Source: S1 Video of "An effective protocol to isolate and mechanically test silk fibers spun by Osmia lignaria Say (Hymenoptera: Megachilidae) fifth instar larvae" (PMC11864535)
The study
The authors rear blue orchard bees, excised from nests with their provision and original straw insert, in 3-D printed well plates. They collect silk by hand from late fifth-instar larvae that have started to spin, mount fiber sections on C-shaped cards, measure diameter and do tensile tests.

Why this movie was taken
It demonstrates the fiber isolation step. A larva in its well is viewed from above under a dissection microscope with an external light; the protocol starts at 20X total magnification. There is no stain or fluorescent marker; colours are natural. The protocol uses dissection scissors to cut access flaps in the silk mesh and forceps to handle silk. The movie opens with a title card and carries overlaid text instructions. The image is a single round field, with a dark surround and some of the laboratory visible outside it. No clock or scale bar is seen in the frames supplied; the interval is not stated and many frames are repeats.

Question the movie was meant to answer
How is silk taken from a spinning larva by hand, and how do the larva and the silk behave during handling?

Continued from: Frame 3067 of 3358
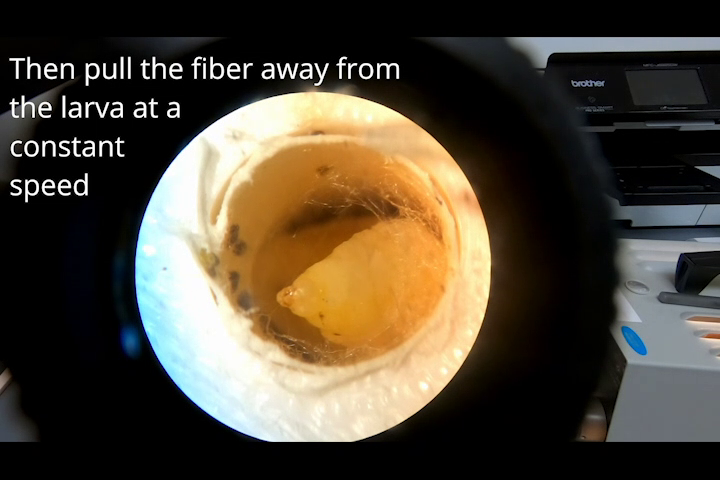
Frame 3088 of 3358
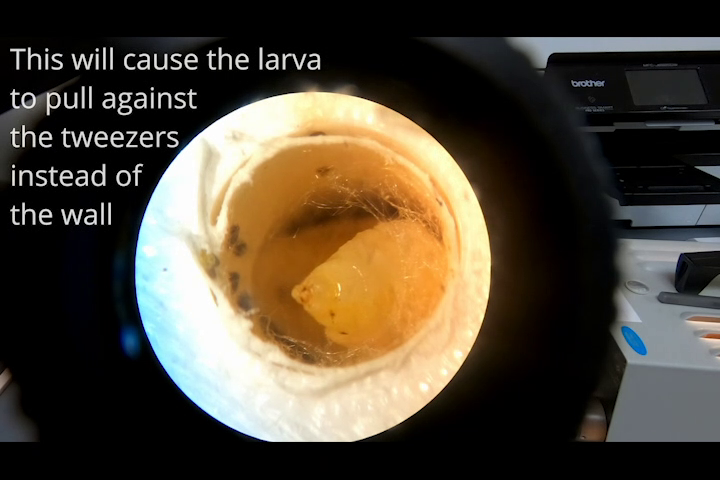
The larva shortens its front end again, slowly drawing its reddish mandible tips back from the frass-marked wall while its rear stays braced. Longitudinal body-wall muscles are probably contracting against the hemolymph, and new glints on the segments behind the head fit a surface that is bunching and tilting upward.

The caption says the larva now pulls against the tweezers instead of the wall. In normal spinning, an anchored strand resists the retreating head, and that tension draws protein from the spinneret. A held strand would let the tweezers supply this resistance, so the larva's own stroke would add to the hand pull. The retraction fits such a stroke, but it is small, smooth and not clearly directed away from where the tool left, so it could equally be ordinary searching.

The far-wall strands keep their arrangement, so that mesh is not visibly being pulled. No strand links mouth and tool, and the larva's pull against the tweezers remains the authors' interpretation.

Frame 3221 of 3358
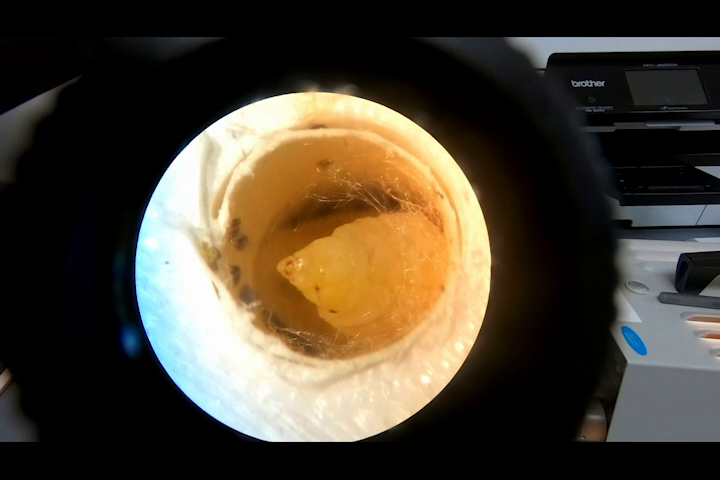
The larva completes a full withdraw-and-reach stroke, so the small retraction in the last note was the start of a much larger one. It quickly shortens its front end until the reddish mandible tips face the viewer, lingers while slowly turning them, then stretches into a lobed taper toward the frass-marked wall, aimed a little further along than before. Longitudinal muscles probably shorten the body; circular muscles then squeeze hemolymph forward while the rear braces.

This reversal is what a spinner needs to draw a span and move to its next anchor. If silk were held by the tweezers, withdrawal could pull fresh protein from the spinneret, but the following reach could slacken or tighten the strand depending on the tool's position, so tension would probably fluctuate. The smooth stroke shows no sign of a tether or jerk, though fine silk might resist too weakly to show. The far-wall mesh stays in place, and no strand is resolved, so searching remains equally possible.

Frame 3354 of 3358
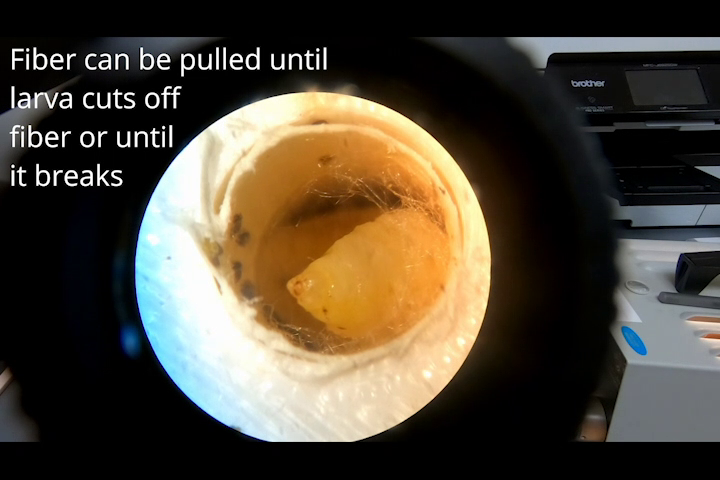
The larva ends the movie still running its spinning-type head cycle, now with a strand in tow. It withdraws from the frass-marked wall until its mouthparts face the viewer, bends them down to the near wall, and sweeps along that wall toward the strands. It then swings its tapered head back toward the frass-marked side. Longitudinal muscles probably shorten the front, one-sided contraction steers it, and hemolymph pressure extends it while the rear braces.

During the sweep a faint, straight line runs from the larva's front end up across the far wall and out over the well rim, and its lower end travels sideways with the head as the mouthparts move. A free or anchored mesh strand would not follow the mouth this way, so this is most likely the fiber still coming from the spinneret and held above, probably by the tweezers now out of view. The larva moves freely against it, so silk seems to pay out easily.

The caption says a pull ends when the larva cuts the fiber or it breaks. Cutting would probably use the mandibles just above the spinneret, whereas breakage would follow when tension exceeds what the new fiber can bear. The line fades from view as the head stretches out at the end, but neither cutting nor breakage is seen. The visit to the near wall could be re-anchoring, though no new strand appears there.

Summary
A late fifth-instar blue orchard bee larva spins by bracing its curled rear and reaching, bending and retracting its front end, probably by muscle action against hemolymph. In bee larvae generally, labial-gland silk leaves a spinneret below the mandibles, is stuck to a surface and is drawn out as the head moves away. Undisturbed, a larva visited and left the well wall repeatedly, and a strand from a wall anchor swung with its head (frames 484–1016). A different well, probably with another larva, held a mesh (1135). Forceps tore out one side as a connected network, while the opposite side survived and the larva brought its mouthparts to the closing tips (1198–1548). Back in what is probably the first well, a larva met the tweezers with its mouthparts (1660–1919); the tips closed in front of them and left carrying silk (about 2050–2110). The larva from the torn mesh was then seen spinning directly: one strand ran from its mouthparts over a tweezer tip toward the wall (about 2587–2605). A faint strand still followed its mouthparts near the end (about 3283–3343).

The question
The movie largely answers this. It shows the handling: clearing mesh (1198–1548), offering tweezers at the mouthparts, pinching and pulling away (1660–2339), or slipping a tip beneath a growing fiber, pinching and pulling (2507–3067). The second method took about four closures (2507–2927). The larvae tolerate this over the filmed period: head movements continue throughout and sometimes lead toward the tool (1548, 1891, 2927, 3354). Mesh stretches and tears away locally (1548). Fresh fiber leaves the mouthparts as a single strand that is straight, then bows as the head moves (2587–2605), and late in the movie a line follows the mouth and leads out of the well (3283–3343), which fits continued drawing by the unseen tweezers. The moment of sticking to metal, the drawing speed, and cutting or breakage are not seen and rest on captions. Held pictures and scene cuts limit before-and-after comparison.

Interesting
1. The head cycle continues with a strand attached, slack, or apparently absent (2339–2416, 2587–2635, 3067–3354). It could be an internally driven motor program needing little feedback from silk tension. Confidence is low to moderate, since tension was not measured. Track head movements while measuring fiber force, with the strand held, slack or cut.

2. Before clearing, the mesh was dense on opposite stretches of wall and sparse between them (1135). The braced rear may limit where the head can reach, or the larva may prefer certain surfaces. The pattern is fairly clear in this one well; its cause is uncertain. Film undisturbed larvae from first silk, in smooth and textured wells, and map contacts against strands.

3. Dark, probable frass pellets sit in a row on the wall, and they stayed there when the nearby mesh was torn out (1135, 1548, 2507, 3354). They may stick where they are released, or be held by finer silk that the forceps missed. Confidence is low to moderate. Follow marked pellets from release, and test whether they detach when all the silk is removed.

